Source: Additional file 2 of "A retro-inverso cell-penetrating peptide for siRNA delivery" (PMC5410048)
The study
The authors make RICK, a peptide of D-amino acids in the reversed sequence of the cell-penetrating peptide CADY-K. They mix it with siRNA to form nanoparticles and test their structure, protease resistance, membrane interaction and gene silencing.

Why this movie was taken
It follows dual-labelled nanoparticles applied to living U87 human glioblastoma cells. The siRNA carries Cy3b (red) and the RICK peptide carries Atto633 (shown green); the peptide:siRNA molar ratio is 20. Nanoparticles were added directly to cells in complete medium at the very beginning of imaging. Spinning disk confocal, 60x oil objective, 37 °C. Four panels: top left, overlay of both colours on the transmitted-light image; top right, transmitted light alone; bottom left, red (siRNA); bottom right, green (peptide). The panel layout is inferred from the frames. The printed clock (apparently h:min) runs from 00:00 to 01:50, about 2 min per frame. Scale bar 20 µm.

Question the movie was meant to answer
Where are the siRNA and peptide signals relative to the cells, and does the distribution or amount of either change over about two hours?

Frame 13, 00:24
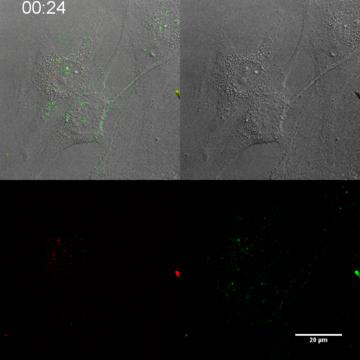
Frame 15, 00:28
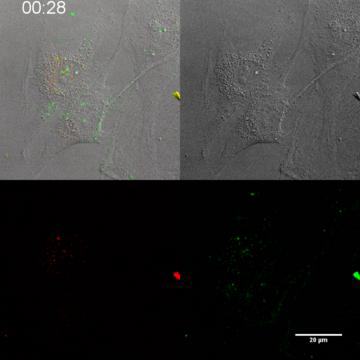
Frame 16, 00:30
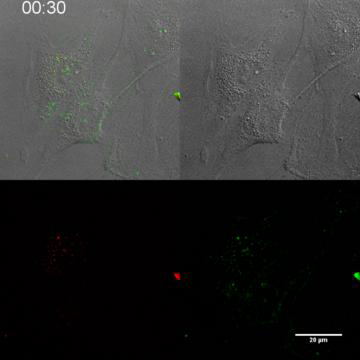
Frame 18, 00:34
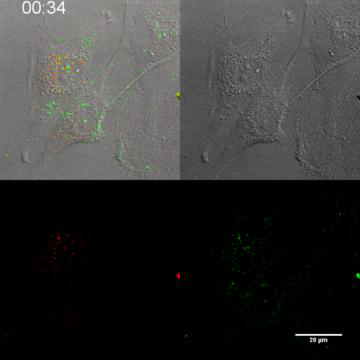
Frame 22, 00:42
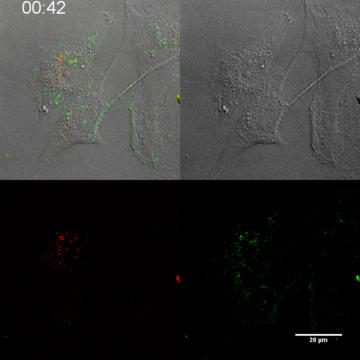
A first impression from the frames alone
Touching cells load siRNA very unequally although both carry RICK. The frames show many Cy3b puncta in the upper cell from 00:24 onward, while the lower cell keeps only a faint haze to 01:50, although Atto633-RICK is clear and rising over both. Total peptide binding therefore does not predict siRNA loading. Inference: the upper cell may capture intact complexes through an uptake state or surface it alone has, while the lower cell binds mainly cargo-poor peptide, or clears or spreads its siRNA below detection. Different cell height in the confocal slice is the main dull alternative.

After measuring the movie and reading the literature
Neighbouring cells show unequal siRNA, partly exaggerated
In one pair of touching cancer cells given the same peptide-siRNA particles, one shows roughly twice the siRNA light of the other, not four times as the dim compressed panel suggests; peptide differs less, and why is untested.

The decisive tests, a z-stack and whole-cell amounts of siRNA and peptide, cannot be run on this movie, so only the appearance of one pair of cells can be judged.

That pair does differ. In the siRNA panel the upper cell averages about four times the lower, while peptide differs about 1.7-fold, however the outlines are drawn. The dim panel exaggerates this. It is broken into codec blocks, and a dimming test shows that so weak a signal can lose a third to two thirds of its light at moderate quality, though little at milder compression. In 14 overlay frames that display the siRNA more brightly the ratio is 2.3, with peptide at 1.45, so siRNA per peptide differs 1.6-fold. The overlay may be slightly compressed at its bright end, so the true figure could be somewhat higher.

The lower cell is not limited to haze. It holds 11-20 siRNA spots from frame 23 on, against 35-53 above and none in background, and in its granular half siRNA coincides with peptide. From about 40 minutes the two siRNA curves, scaled to their plateaus, agree. Peptide is also higher in the upper cell, so it predicts the direction, though not the size, of the siRNA difference.

Part of the gap reflects where peptide sits. The lower cell's eastern half has peptide but almost no siRNA, and the paper reports peptide on the plasma membrane without siRNA. This is not the whole story: comparing the reddest half of each cell leaves 1.47, the western half of each 1.25, and matched peptide brightness 1.3-2.1. An earlier near-equal value of 1.05 compared unlike regions and is not used.

The cause of the remainder is untested. Different cell depth is plausible, but my nuclear-hole test changed sign over time, and Methods leave slice or projection unclear (supplement page S5). Cy3b is quenched about 4.6-fold in complexes, so brighter siRNA may mean release, not amount. Against a general rule, the one touching pair in Fig. 4c has siRNA in both cells, while a third cell here is siRNA-poor.

Variable internalisation among like cells is well known; the nearest opened paper found its two labels highly correlated. What is left as new is a modest label-ratio difference in one pair. I regard it as a probably ordinary, exaggerated example.

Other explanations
1. Different height or focal plane (about 0.5 that it contributes). FOR: green nucleus/ring 0.56 upper vs 0.87 lower at frames 25-28, 0.82 vs 1.57 at 51-54 (hand-placed discs). AGAINST: at frames 14-17 the order is reversed (2.23 upper, 0.37 lower), so the test is inconsistent; transmitted-light texture is similar (SD about 10 vs 9). Methods say images were 'projected', so slice or projection is unclear. A plane shift alone need not change red:green.
2. Real difference in siRNA per peptide (intact complexes versus cargo-poor peptide), about 0.15. FOR: 1.25-1.6-fold in the overlay under equal selection and 1.32-2.14 at matched green. AGAINST: 1 pair, no volume data, other causes below.
3. Brightness by dequenching, not amount (about 0.2 that it contributes). FOR: unlabelled RICK quenches Cy3b about 4.6-fold, and labelled RICK is also expected to quench, so more release brightens red. AGAINST: red coincides with peptide spots in the upper cell (r 0.66-0.75).
4. Pure compression or display artefact (about 0.05). AGAINST: 14 of 14 strong overlay frames keep at least 2.0-fold red.
5. Lower cell cleared its siRNA (under 0.05). AGAINST: no peak and fall beyond that of the upper cell. Spread below detection is not excluded.

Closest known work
NEAREST: PMC9131125 (opened, passages): cell-to-cell variability in internalisation of a dual-labelled anti-transferrin-receptor antibody is mainly biological, and its two labels are highly correlated. Same: unequal internalisation in one population. Different: receptor probe, B cells, flow cytometry, and labels that agree.
PMC5410048 (opened; source): same cells and labels; membrane RICK without siRNA; no unequal neighbours.
PMC3187819 (opened, passages): parent CADY:siRNA in HeLa, little endosome overlap; no carrier:cargo comparison between neighbours found.
PMC3816687 (opened, passages): non-covalent peptide-cargo uptake differs by cell type, peptide and cargo; not between neighbours.
PMC8359084 (opened, passages): related WRAP nanoparticles, uptake compared between peptides.
PMC4169511 (search result only): variation in mRNA lipoplex delivery.
LEFT AS NEW: only that, in one U87 pair, the label ratio of a peptide:siRNA particle differs about 1.25-1.6-fold between neighbours.

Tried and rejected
Explaining the whole gap by surface peptide: my earlier 1.05 compared the whole upper cell with the lower cell's reddest half; under equal selection 1.47 and 1.25 remain, so withdrawn. Red-panel ratio as a measure of loading: rejected, weak red is lost to compression. Raw R channel: the codec background itself steps from 0 to about 2, so luma was used. Nuclear-hole test of height: inconsistent over time. Clearance: no decline specific to the lower cell. Panel misregistration: rejected by shifted controls. Focus loss in the lower cell: texture similar. JPEG quality 12 removed nearly half of even the undimmed upper-cell signal, too harsh to use.

